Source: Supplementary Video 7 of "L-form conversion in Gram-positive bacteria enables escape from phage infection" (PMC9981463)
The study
The authors work on Gram-positive bacteria, phages and phage endolysins, enzymes that cut the peptidoglycan cell wall. They ask what happens to bacteria whose wall is attacked when the medium protects them from osmotic bursting. Cells that live without a wall are called L-forms; unlike protoplasts, they can proliferate.

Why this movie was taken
It follows Enterococcus faecalis strain Rev after exposure to Ply007, the purified endolysin of Enterococcus phage Efs7 (about 1 µM), under osmoprotective conditions. The methods describe 1 h of exposure at 30 °C before this type of time-lapse, so 0 min is probably after treatment, not the moment of enzyme addition; this is not stated for this file. E. faecalis was mounted on DM3 agar (succinate as osmoprotectant) with cysteine and imaged at 30 °C. Single panel, phase contrast only, no fluorescent marker. The printed clock runs from 0 to 280 min over 29 frames, about 10 min apart. Scale bar 2 µm.

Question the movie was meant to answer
What happens over several hours to endolysin-treated E. faecalis in osmoprotective conditions, and do the number, size or shape of the bodies change?

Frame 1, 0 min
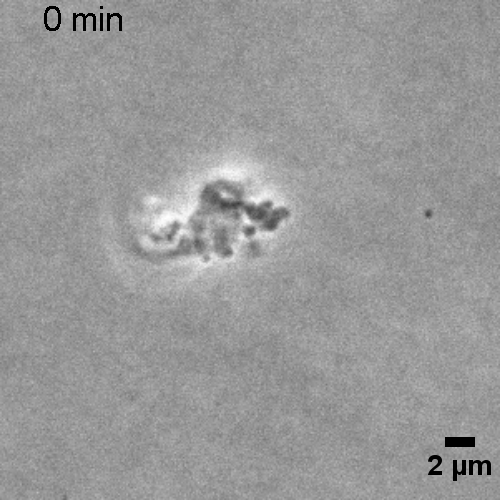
Enterococcus faecalis is a roughly 1 µm ovoid coccus that normally lives as pairs and short chains. A thick peptidoglycan wall holds its shape against turgor, and FtsZ-guided wall synthesis at midcell splits it in two. Ply007 cuts that peptidoglycan. In ordinary medium the unsupported membrane would burst, but here succinate balances the osmotic pressure, so a wall-deficient cell can survive. The experiment asks what survivors do next: lyse, persist as protoplasts, rebuild a wall, or proliferate as L-forms. In other bacteria, L-forms multiply without the FtsZ machinery, by making excess membrane that blebs and breaks into daughters.

At 0 min the population is a clump about 10 µm across, made of irregular bodies rather than clean pairs or chains. On one flank, dense, lobed bodies of roughly 0.5–1 µm touch each other and probably still hold concentrated cytoplasm, since phase contrast darkens with dry mass. Elsewhere paler, blurred material could be cells that have lost contents, debris, or cells out of focus. This disorder fits wall damage already done before filming, but phase contrast cannot show whether any wall remains, and a single frame cannot show which bodies are alive. A lone speck of about 0.5 µm lies apart from the clump; it may be a small cell fragment or debris.

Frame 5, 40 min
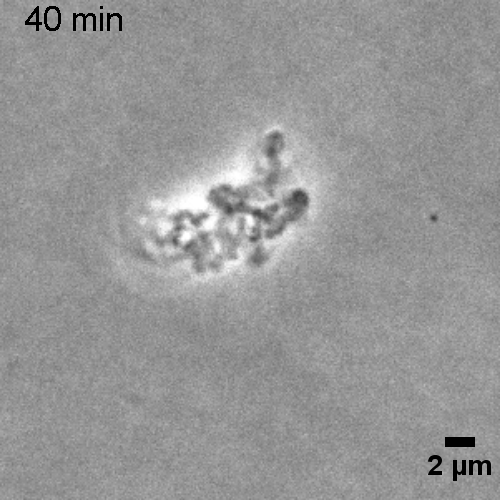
The wall-damaged enterococci are changing shape and spreading outward, not simply persisting or bursting together. On the dense flank, a narrow protrusion appears by 10 min, rounds up by 20 min, and is a dark body about 1.3 µm across by 40 min. A beaded string, first faint at 10 min, reaches about 3 µm beyond the clump by 20 min and then barely lengthens. This fits membrane and cytoplasm bulging through gaps in the wall, or L-form-like blebbing fed by excess membrane. The early speed suggests existing material was redistributed as well as new material made. The string may partly have risen into focus, though the isolated speck stays sharp and does not grow.

The paler side also rearranges into lobes, so it is probably not all inert debris as I allowed earlier. A small dense body near the flank pales after 20 min, perhaps by losing or passing on its contents. No daughter has clearly separated, so proliferation is not yet shown.

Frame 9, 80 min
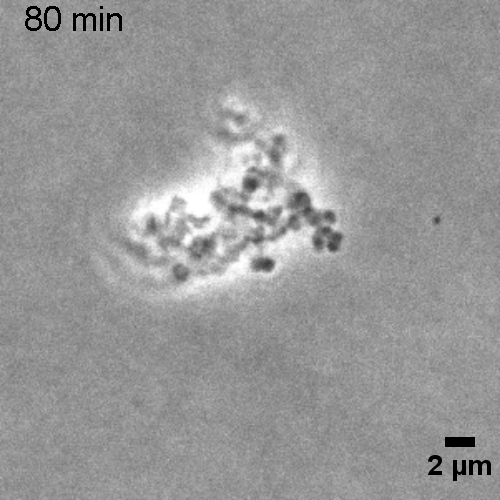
The wall-damaged enterococci are now producing more distinct bodies, the first good sign of proliferation. The dense body on the flank puts out a small bud by 60 min. By 70 min the bud has become a short branched string, and by 80 min a cluster of about six bodies, each 0.7–0.9 µm, reaching about 3.5 µm beyond the parent. The parent stays about as dense and only slightly smaller, so the cluster probably reflects growth as well as redistribution, perhaps fed by neighbours. Beading into several units within about 20 min fits L-form-like blebbing and fragmentation.

Division at a septum remains possible: below the clump, one body darkens by 50 min, elongates, and is two-lobed by 80 min, like a coccus pair. Phase contrast cannot tell a septum from a membrane neck.

Activity is uneven. A roughly 1.1 µm sphere seen from 50 min persists without dividing, while pale, defocused lobes extend beyond the older string. The new bodies still touch, so complete separation is unproven.

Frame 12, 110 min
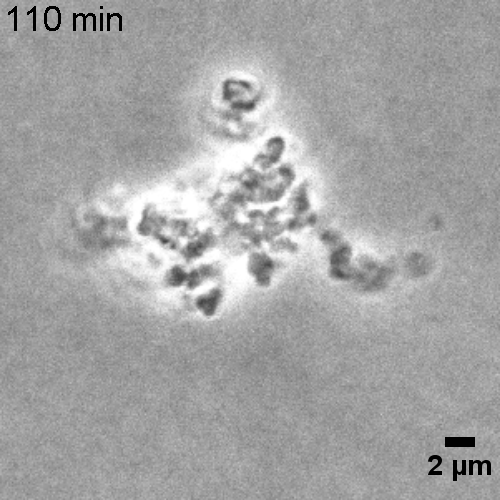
The enterococci are now spreading on several fronts, more in keeping with L-form-like growth than with orderly coccal division. The flank cluster stretches into a beaded chain, advancing nearly 3 µm by 90 min and swelling into a broad lobe at its tip by 100 min. By 110 min a pale, round body of about 1.6 µm marks the front, almost 10 µm from the flank parent. On the opposite side of the clump a pale, lobed mass about 3 µm wide also comes into view at 100–110 min. *E. faecalis* is non-motile, so internal pressure and membrane growth probably drive this extension.

The two-lobed body below the clump becomes a larger, irregular mass instead of parting into two cocci, which weakens the septum idea. The sphere I called persistent broadens from 90 min and gives way to several lobes, so it was only delayed.

Focus shifts at 110 min, blurring the lone speck. The gap seen behind the outer flank body therefore cannot show a separated daughter, and neither the sudden paling of the flank parent nor the sharp ring-like outer lobe can be read as lysis or vesicle formation. A compact, angular body at the clump's lower edge is sharp only in this plane, so it probably lay out of focus before.

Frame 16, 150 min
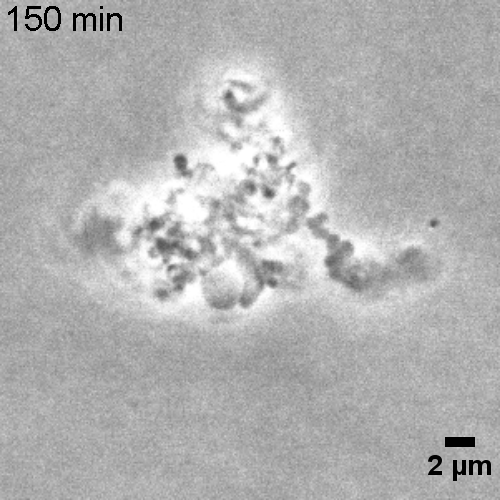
The wall-damaged enterococci now diverge: some material swells, while other material breaks into smaller bodies. At the clump's lower edge a smooth, pale sphere bulges out by 120 min, is about 2.8 µm wide by 130 min, then holds that size. It lies close to the angular body seen at 110 min and may come from it, but the focus change between those frames hides the link. Such a wide, pale body suggests water entry diluting the cytoplasm more than new synthesis, though fusion is possible. Its round outline fits a membrane no longer shaped by a wall, and its persistence argues against complete bursting; whether it is alive is unknown.

Beside it, the irregular mass gives way between 140 and 150 min to a pale, elongated lobe and several small dense bodies. The cluster on the opposite side from the flank chain also becomes more beaded. A separate dense body, about 0.9 µm across, appears abruptly beside the clump at 120 min, where nothing was seen at 100 min, so it probably moved or rose into view. It gains a small bud by 140–150 min, consistent with L-form-like fragmentation.

With focus restored from 120 min, the outer flank body is visibly joined to its chain. That chain has not advanced since 110 min.

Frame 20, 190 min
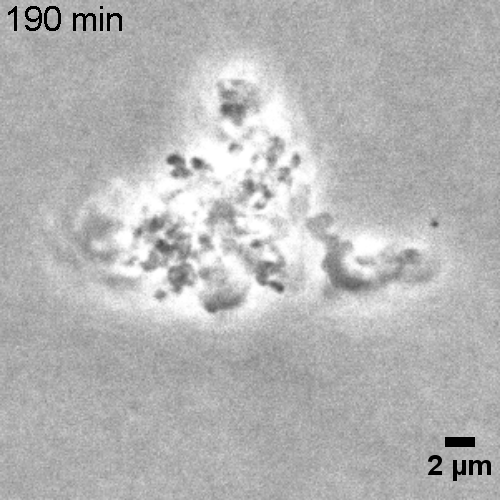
The wall-damaged enterococci are now losing some swollen bodies while more small, dense ones appear. The large pale sphere is gone between 150 and 160 min, along with the elongated lobe beside it. Membrane rupture is likely, though rapid shape change is possible and a slight loss of focus at 160–170 min exaggerates the switch. A darker body, just over 2 µm wide, lies in its place and widens to nearly 3 µm by 190 min, when focus has recovered, as a dense crescent under a pale dome. It may be a remnant or a neighbour.

The irregular mass that seemed to have split at 150 min is one compact, angular body again at 160 min, so that split did not last. It then breaks into a curved, beaded string by 190 min, as in L-form-like fragmentation.

The isolated budding body gives the best evidence yet for proliferation: its bud enlarges into a second lobe by 160 min, a faint third body appears beside them at 170 min and is dense by 180 min, with a visible gap. It may be a daughter, or a pale neighbour that moved or came into focus.

Bodies beside the flank chain swell and fade, probably through dilution or leakage. The chain's beads blend into a smoother tube, perhaps by fusion or focus change, with no advance.

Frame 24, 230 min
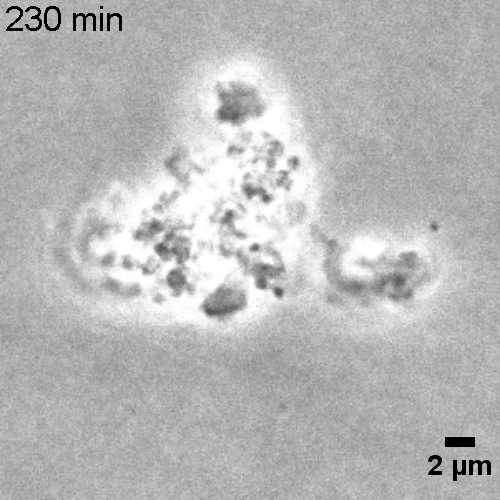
The wall-damaged enterococci keep turning over: some lineages fragment into small bodies while others lose their contents, so births are partly offset by losses. The isolated budding group shows both. Its third body enlarges and becomes two-lobed by 210 min, then the group pales, leaving only a faint remnant by 230 min. My best candidate for proliferation therefore did not last, probably through lysis or leakage, since the lone speck stays sharp.

The curved string beside the lower mass gives better support for fragmentation: its end bead rounds into a dense body of about 0.7 µm, nearly separate from 210 min. Several small bodies also emerge from the pale swollen material on the opposite flank.

The swollen lower body loses its pale dome between 220 and 230 min, leaving a dense, angular body nearly 3 µm wide, perhaps after rupture of a neighbouring vesicle.

The flank tube thins near the clump by 210 min as its outer end becomes denser and beaded, suggesting cytoplasm shifting outward, though leakage plus local growth would look similar.

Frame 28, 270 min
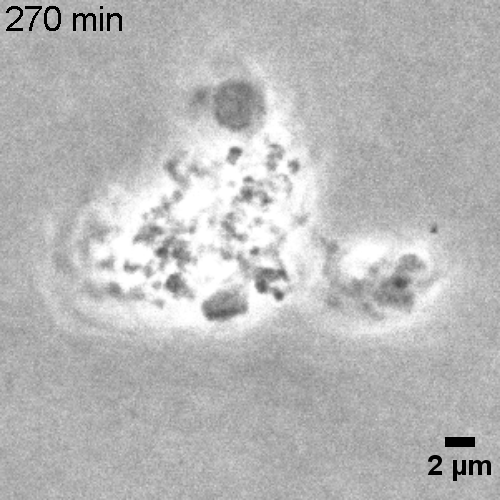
The wall-damaged enterococci now show the reverse of fragmentation: a many-lobed body at the tip of the clump, opposite the lower angular body, rounds into one smooth sphere. It is still lobed at 240 min, a round body about 3.2 µm wide by 250 min, then nearly 3.5 µm by 260 min, after which its width hardly changes. A sphere is what a membrane under tension adopts once no wall shapes it, so the lobes probably fused or lost their last wall constraint. The new sphere is also darker than the lobed body, so rounding probably made it thicker or gathered nearby material, although a slight focus change at 250 min may contribute. Its volume then rises about 1.25-fold in 10 min while it pales, which points to water entry more than growth. It keeps paling at 270 min with little further swelling, so slow leakage is possible too. A body of about 1 µm appears beside it by 250 min, perhaps expelled, and remains at 270 min, slightly paler; its origin is unclear.

Beneath the sphere, a faint body darkens and becomes two-lobed, possibly budding. The flank tube, already thin near the clump, pales in its middle stretch between 260 and 270 min while its outer end becomes denser. Outward transfer of cytoplasm and leakage plus local growth both remain possible. The lower angular body barely changes.

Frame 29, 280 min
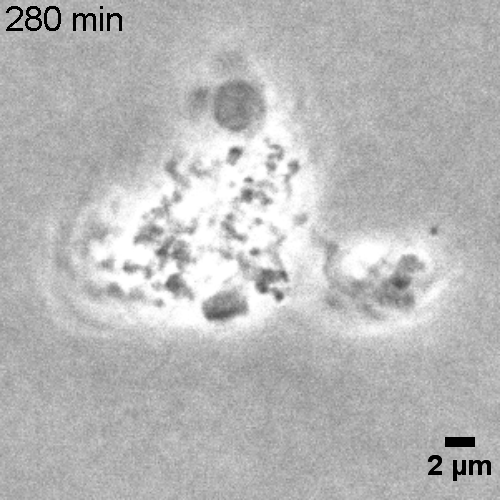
The enterococci change little in shape in the last 10 min. The large sphere stays round at about 3.5 µm, so its swelling has almost stopped, probably because the osmotic forces across its membrane are close to balanced. It still pales, while the dense lower body does not, so the loss of contrast belongs to the sphere and suggests slow leakage of cytoplasm, or further dilution too small to measure in its width. It has neither visibly burst nor divided. The body beside it is still there, with a pale lobe below its dense part; it could be a daughter, but its origin is unclear. The two-lobed body beneath the sphere darkens a little and has not divided further, which leaves budding unproven. On the flank, a ring-like outer lobe becomes a denser bead, too small a change to separate from focus.

Over 280 min, a clump about 10 µm across has become material spanning more than 20 µm, with many small, irregular bodies and a few swollen ones. Budding, beading and outward spread favour L-form-like proliferation, with frequent losses, over simple lysis or static protoplasts. Phase contrast cannot confirm wall loss, viability or any single lineage.

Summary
Ply007 cuts the peptidoglycan that shapes *E. faecalis* and resists turgor; succinate lowers the osmotic load, so damaged cells can keep their membrane and contents. In L-forms of other bacteria, excess membrane synthesis drives blebbing and fragmentation without FtsZ [PMC4244569]. This clump behaved much like that, but unevenly. At 0 min it was an irregular mass about 10 µm across. Protrusions formed by 10–40 min, and a flank body budded at 60 min and had a cluster of about six touching bodies beside it by 80 min. Beaded outgrowth carried the material to more than 20 µm across by 110–120 min, after which the outer span hardly grew. Turnover then dominated: a pale sphere of about 2.8 µm, swollen by 130 min, was gone by 160 min; an isolated budding group faded by 230 min; and small dense bodies formed elsewhere. Between 240 and 260 min a lobed body rounded into a sphere of about 3.5 µm, which persisted to 280 min but steadily paled.

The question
The movie answers this partly. Number, size and shape all change. Distinct dark bodies and lobes rise roughly two- to threefold by 80 min and change little in number after about 120 min, though crowding, brightening halos and focus prevent an exact count. Sizes diverge into many bodies below about 1 µm and a few near 3 µm (130–150, 230 and 280 min). Shapes include buds, beads, tubes, angular masses and spheres. The 60–80 min budding and the 190–210 min beading best support L-form-like proliferation, while losses at 150–160 and 220–230 min show that many bodies fail. No daughter was followed through clear separation and renewed division, and phase contrast cannot show wall loss or viability. The study's shorter movies of Ply007 exposure help place the start: in osmoprotective medium, ovoid cells in chains bulge and round up into dark bodies within about 14 min, with few lost, whereas in hypotonic medium nearly all become pale ghosts within 5 min. The irregular bodies here at 0 min therefore fit enzyme damage. Without an untreated clump filmed for hours, the later changes cannot be firmly assigned to Ply007.

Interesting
1. A many-lobed body became one smooth sphere at 240–250 min, swelled about 1.25-fold in volume by 260 min, and went on paling after its width had nearly stopped changing. Joined lobes may have fused, or a last wall constraint may have failed while water entered; the later paling may be slow leakage. The rounding and paling are clear; their causes are uncertain. Mixing of two cytoplasmic fluorescent proteins would test fusion, retention of one such protein would test leakage, and a fluorescent D-amino acid would reveal newly made or remodelled wall.

2. A dense body nearly 3 µm wide stays angular from 230 to 280 min, although a fluid membrane under tension should round up. Wall remnants, a stiff cytoplasm or confinement by agar and neighbours could hold it. I am fairly sure of the shape, not of the reason. Wall-binding probes, a membrane dye and imaging in liquid would separate these.

3. Outward spread largely stops by 110–120 min while fragmentation and losses continue. Births may be balanced by lysis, or local nutrients, light damage or residual enzyme may limit growth. Oxidative damage is another candidate, since it limits growth of wall-free *B. subtilis* and *E. coli* [PMC4510147]. Confidence is moderate, from one clump. Membrane-integrity dyes, three-dimensional counts, lower light exposure, low-oxygen imaging and fresh medium in a flow chamber would test this.

